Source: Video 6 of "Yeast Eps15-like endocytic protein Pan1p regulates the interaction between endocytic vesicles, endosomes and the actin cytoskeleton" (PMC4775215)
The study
The authors use live fluorescence microscopy of budding yeast (Saccharomyces cerevisiae) to ask how phosphorylation of Pan1p, an endocytic coat protein that can bind actin filaments, by the kinases Ark1p and Prk1p bears on endocytic vesicles, endosomes and actin.

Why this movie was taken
To look at the direct, short-term consequence of switching the kinase off. The cells lack Ark1p and carry prk1-as3, a Prk1p version that the drug 1NA-PP1 inhibits specifically. Four rows, top to bottom: untreated (-1NA-PP1), then 1, 3 and 10 min after adding 100 µM 1NA-PP1. Columns: Abp140-3GFP (left; green in merge), used to label actin cables; Pan1-mCherry (centre; red in merge), used to label endocytic vesicles; merge (right). White arrowheads in the merge mark examples chosen by the authors. Widefield microscopy, both colours taken simultaneously at 25 °C, 1 s between frames; printed clock 00:00 to 00:39. No scale bar in the frames.

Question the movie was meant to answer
How do Pan1p-labelled structures and actin cables look and behave relative to each other without the inhibitor and at different times after adding it?

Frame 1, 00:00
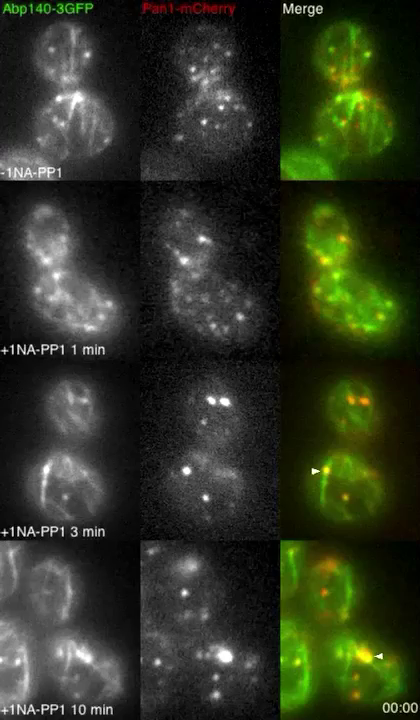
In a budding yeast cell, endocytic sites at the plasma membrane assemble a coat that includes Pan1p, which helps Arp2/3 build the branched actin that drives the vesicle inward. From other work, Ark1p and Prk1p then phosphorylate Pan1p, helping the coat come apart as the vesicle internalizes. Actin cables are a separate, formin-built network of bundles running along the mother–bud axis. Abp140-3GFP marks the cables but also lights up patch-like spots. With Ark1p absent, 1NA-PP1 removes the remaining Prk1p activity, so the experiment asks what Pan1p structures do when that brake is lost, and how they relate to cables.

Without drug, Pan1p sits in many small, separate spots in bud and mother, while cables fan from the neck into the mother, as expected for working coat turnover. At 1 min most spots are still small, though a few near the neck and in the bud are brighter. At 3 min Pan1p is concentrated in a few intense spots, one of them at the end of a thick cable (arrowhead). At 10 min a large Pan1p body overlaps strong Abp140 signal (arrowhead), probably clustered material that failed to uncoat. The rows show different cells, and a still cannot distinguish attachment from overlap in widefield projection.

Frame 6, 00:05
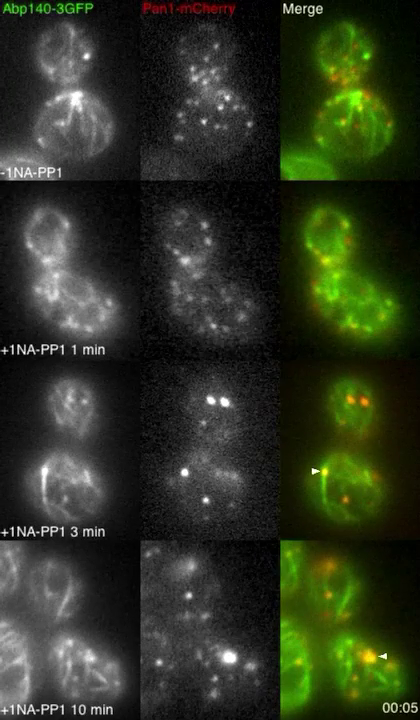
Actin filaments are rearranging within seconds, while the large Pan1p bodies in drug-treated cells persist. At 10 min, a bundle in the upper cell swings from hugging the cortex to a straight oblique line, and several short cables appear in the lower cell. The bright Abp140 streak over its large Pan1p body withdraws and the signal there weakens by about a quarter, yet the body stays bright and shifts only slightly outward. So their overlap varies, either because actin there turns over or because a cable slides off or out of focus. In the upper cell, a thin cable comes to end on a compact Pan1p spot and the two shift together, so small Pan1p spots may hold cable ends too.

At 3 min, the arrowed Pan1p spot stays at the end of the thick cable throughout, with little change in the Abp140 over it. That favours a real association over chance crossing, probably through Pan1p's actin-binding activity, but with so little movement it does not prove a tether.

At 1 min, the brightest bud spot gives way to smaller ones, so Pan1p is still rearranging there. Without drug, cables remodel while Pan1p stays in small, separate spots.

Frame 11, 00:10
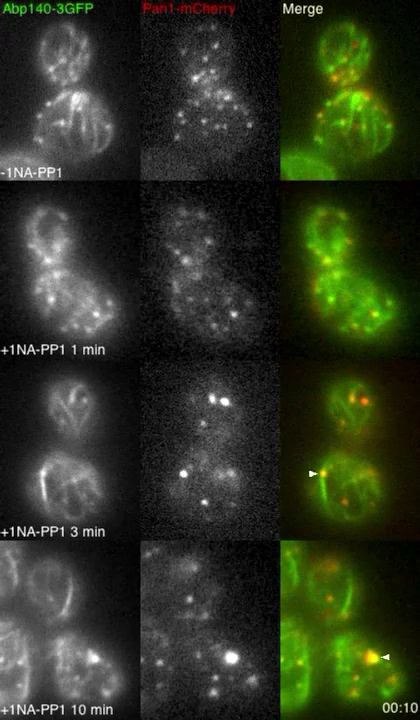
In the 10 min row, the large Pan1p body keeps its actin: Abp140 over it partly recovers while short cables elsewhere in that cell disappear. Pan1p stays intense, though too bright on this display to show modest changes, so the weaker Abp140 at 00:05 did not mean lasting separation. A stable Pan1p body with actin turning over around it, or cables repeatedly contacting it, would explain this. In the upper cell the thick bundle bends back along the cortex, and the compact Pan1p spot still sits at the end of a thin cable.

In the 3 min bud, cables now form a V, and one of two bright Pan1p spots gains Abp140 and shifts slightly, probably by contacting a cable. The arrowed spot creeps outward with its cable, and Abp140 at their junction stays about as strong as before.

At 1 min, a Pan1p spot in the mother brightens and moves inward from the cortex, mostly between 00:07 and 00:09, still overlapping Abp140. It may be an internalizing vesicle keeping its coat, as expected with Prk1p blocked. Without drug, a bright Abp140 spot at the bud edge vanishes within seconds, while Pan1p remains in small, scattered spots.

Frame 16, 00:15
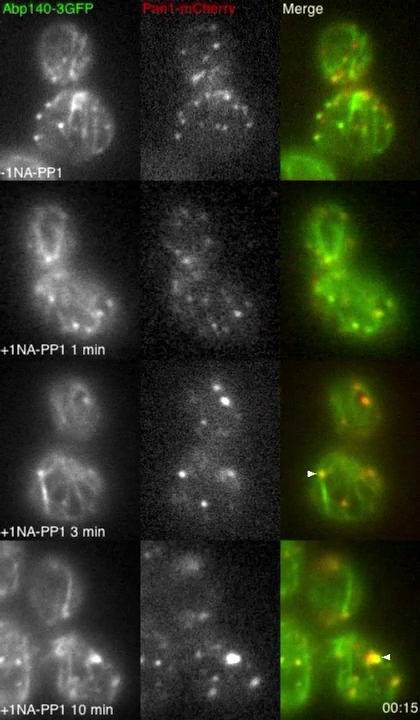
In the 3 min bud, actin now appears to carry a Pan1p body with it. One of the two bright Pan1p spots moves away from the neck, mostly in the first three seconds, as the Abp140-marked cable arm overlapping it bends the same way; its neighbour barely moves. The V then fades, leaving Abp140 concentrated over the neighbour. This coordinated movement supports attachment better than static overlap, though whether the cable pulls the spot or both are moved together is unclear. The arrowed spot stays where the thick cable meets a thinner one curving over the mother, so Pan1p may be holding actin filaments at that point.

At 10 min, Abp140 stays strong over the large body. In the upper cell, the compact Pan1p spot moves with the end of its thin cable and disappears between 00:12 and 00:14, by coat loss or by leaving focus. The thick bundle's base now carries a bright Abp140 focus where it meets another Pan1p spot.

At 1 min, the mother spot's inward excursion partly reverses as its Abp140 weakens, while Pan1p persists. Without drug, one mother site completes a normal sequence: its Pan1p disappears by about 00:14 while Abp140 peaks there and remains. Neighbouring Pan1p spots persist, so bleaching does not explain the loss.

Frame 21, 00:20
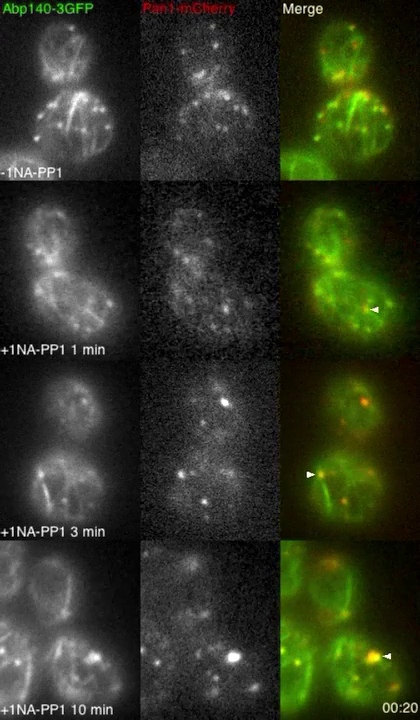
At 1 min of drug, an endocytic vesicle moves into the mother with Pan1p still on it and an actin filament attached or lying close. The persistent spot gains Abp140 by about 00:17 (arrowhead), then steps inward and toward the neck second by second. A straight Abp140 filament extends from it back toward the cortex, and by 00:20 the Abp140 on the spot itself has weakened while that filament is bright and Pan1p remains clear. The coat, lacking Prk1p activity, probably stays assembled and keeps contact with the filament's end. Whether the filament pushes the vesicle inward, or both are moved together, is unresolved.

Without drug, a cortical spot in the mother behaves differently: Pan1p fades while the Abp140 spot remains, as expected when the coat leaves before the actin.

At 3 min, the arrowed Pan1p spot keeps its place at the cable end, creeping only slightly outward, even as the cable bows. The displaced bud spot fades and blurs, by coat loss or by leaving focus, while its neighbour stays bright. At 10 min, the lower cell's long bundle gives way to short pieces, while the large Pan1p body persists with Abp140.

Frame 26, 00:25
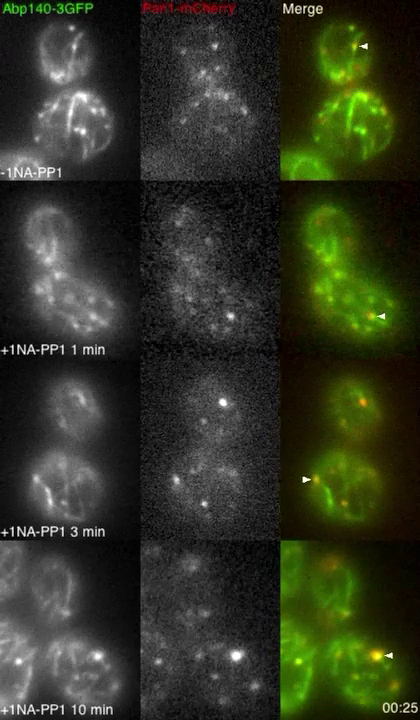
Pan1p and the cable end are moving as a unit at 3 min, which strengthens the case for a tether. The arrowed spot had been creeping toward the cortex, and from about 00:22 it drifts faster, outward and away from the neck. The thick cable's tip goes with it, so the bundle becomes more bent. Pan1p probably binds the filaments there, though whether cable or vesicle drives the shift is unclear. In the bud, Abp140 builds up again over the bright, nearly stationary Pan1p body.

At 1 min, the arrowed vesicle turns and travels away from the neck, mostly by about 00:23, roughly along the line of the straight Abp140 filament that ends on it. Abp140 returns over the spot while Pan1p stays bright. In other work, vesicles move passively with cables (PMC8628263), which would fit, but sliding along the filament is also possible.

Without drug, a bud Pan1p spot (arrowhead) that was present long before gains Abp140 only from about 00:21 to 00:24, coat first and actin later, beside a cable. Such contact is therefore not unique to inhibition. In the mother, a Pan1p pair fades as nearby Abp140 spots brighten, consistent with normal uncoating. At 10 min, the large body and its Abp140 shift slightly together.

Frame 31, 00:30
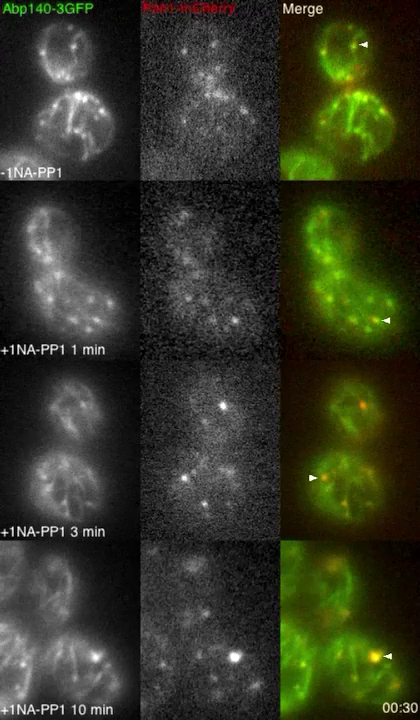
At 3 min of drug, the cable buckles while its end stays with Pan1p. By 00:26 to 00:28 the thick bundle folds into a tight arc that still joins the arrowed spot, its far end drawing up toward it, and by 00:30 only a compact Abp140 patch remains beside the spot. Pan1p stays compact and reverses its outward drift, moving inward from the cortex as the bundle collapses. A cable that bends this far without letting go of the spot supports a firm attachment there, although compression, turnover or a turn out of the focal plane could each shorten it. In the bud, Abp140 over the bright Pan1p body weakens as cables reappear nearer the neck, and the body shifts slightly that way.

At 1 min, the arrowed vesicle creeps farther from the neck, keeping both Pan1p and Abp140. At 10 min, a long cable reforms in the lower cell beside the nearly stationary large body, and another cable ends squarely on a small Pan1p spot, so cable-end contact is not limited to the large body. Without drug, the arrowed bud spot's Pan1p dims while its Abp140 persists, consistent with uncoating, though Pan1p is still detectable.

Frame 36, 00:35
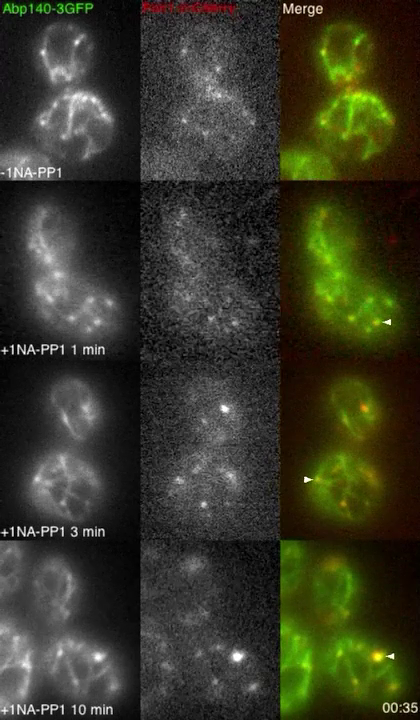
At 3 min of drug, the arrowed Pan1p spot is back at a junction of actin cables. The compact Abp140 remnant stays beside it, cables reappear in the mother from about 00:33, and by 00:35 several meet a bright Abp140 focus at the spot, which has moved back toward the cortex. Pan1p there dims by about a third while another mother Pan1p spot hardly changes, so part of the coat may have been lost, or this spot alone has left focus. The bud's Pan1p body stays bright while a long cable appears away from it, so not every nearby cable is attached.

At 1 min, the arrowed vesicle keeps Abp140 but its Pan1p clearly dims by 00:35; residual or slower uncoating is possible, but so is defocus. Without drug, the arrowed bud spot loses its Pan1p by about 00:33, and the remaining Abp140 spot slides along its cable toward the bud cortex, so vesicle-like actin can follow cables after normal uncoating. A cortical site in the mother gains Pan1p, consistent with continued turnover. At 10 min, the large Pan1p body persists with Abp140 as neighbouring cables rearrange, and the small Pan1p spot moves away from the neck with the cable it touches.

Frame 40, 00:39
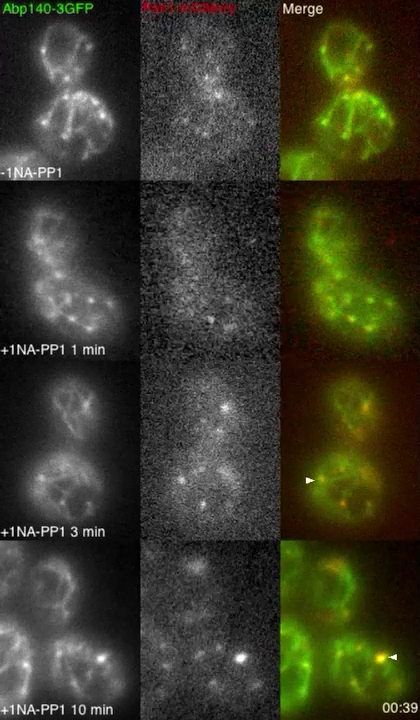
At 1 min of drug, the arrowed vesicle ends its life as a separate Pan1p–actin spot. It keeps both markers until about 00:37, then disappears within a second or so as a neighbouring Abp140 spot brightens and diffuse Pan1p appears beside it. The vesicle may have joined its neighbour, or it may have uncoated or left focus while another site matured. A second mother Pan1p spot stays compact with Abp140, so coat loss is not general.

At 10 min, the large Pan1p body remains bright and shifts outward together with its Abp140 while a short cable beside it breaks up. The small Pan1p spot still lies on its cable, which now extends past it. Actin continues to turn over, but the large Pan1p assembly does not visibly disperse.

At 3 min, the bud body dims and broadens while bud cables remain sharp, so whole-cell defocus does not explain it; the body may be loosening or moving out of the focal plane. The arrowed spot still overlaps Abp140 as mother cables soften. Without drug, the Abp140 spot that followed the bud cable fades, and small Pan1p and Abp140 spots appear near the neck while mother cables stay largely in place, consistent with continuing endocytosis without large clusters.

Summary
Yeast endocytic sites assemble a Pan1p-containing coat, build actin to pull the vesicle inward, then shed the coat with help from Prk1p. Without drug, Pan1p stays in small scattered spots. At several sites Abp140 rises on an existing Pan1p spot and Pan1p is then lost, often within about 10 s (mother 00:10–00:14 and 00:12–00:20; bud 00:21–00:33), while neighbouring Pan1p persists, so bleaching alone does not explain it. After 1 min of drug, one mother-cell spot carries both markers for about 37 s, moves inward (00:17–00:20) with a straight filament attached or close by, travels back roughly along that line, and is lost at about 00:38. At 3 min, a few bright Pan1p bodies dominate. One sits at a thick cable's end from 00:00, shifts with it at 00:22–00:25, stays joined as the cable buckles at 00:26–00:28, and is at a cable junction by 00:35. At 10 min, one large body persists with Abp140 to 00:39, and small Pan1p spots also sit on cable ends. Blocking Prk1p therefore probably leaves Pan1p assembled and able to hold actin. Cables keep remodelling in every row.

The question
The movie answers largely by example. Without inhibitor, Pan1p spots are small and separate, and some lie beside cables; one Abp140 spot slides along a bud cable after its Pan1p has gone (00:32–00:36). At 1 min, Pan1p stays on a spot whose path roughly follows a filament (00:17–00:30). At 3 min, association is clearest: a Pan1p spot holds a cable end, moves with it and survives its buckling (00:00–00:28), and a bud spot shifts as its cable bends (00:10–00:13). At 10 min, a large Pan1p body stays with concentrated Abp140, and smaller spots move with cables (upper cell to 00:12; lower cell 00:27–00:37). Each condition shows different cells, few in number, in widefield. The Pan1p display appears to be rescaled as mCherry bleaches, so brightness over time is unreliable. Timing, frequency, direct binding, dependence on Prk1p and which component drives the movement remain unproven; the related kinase Akl1 can also phosphorylate Pan1p (PMC6078453).

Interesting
1. At 3 min, the cable folds into an arc without releasing the arrowed Pan1p spot, then collapses to a patch beside it. Pan1p may anchor the end while the rest is compressed or disassembled, or the cable may have rotated out of the plane. I am fairly sure of the arc, less of its cause. Volume imaging, and the same experiment with Pan1p lacking its actin-binding region, would test this.

2. The large body at 10 min creeps outward by nearly a quarter of the cell's width over 39 s, in bursts, its Abp140 moving with it, while a small Pan1p spot in the same cell does not follow. It could be pushed by its own actin or pulled by cables. My confidence in the movement is good, in its cause low. Tracking it in 3D, then adding latrunculin, or inhibiting Arp2/3 and formins separately, would separate these.

3. At 3 and 10 min, a few bodies hold much of the Pan1p signal while fainter spots remain. Bodies may grow by fusion or by drawing down the free pool. The contrast is clear, but its origin was not seen; the disappearance beside a neighbour at 1 min (00:38) is only a possible fusion. Following single cells from before drug addition, with low bleaching, would show it.

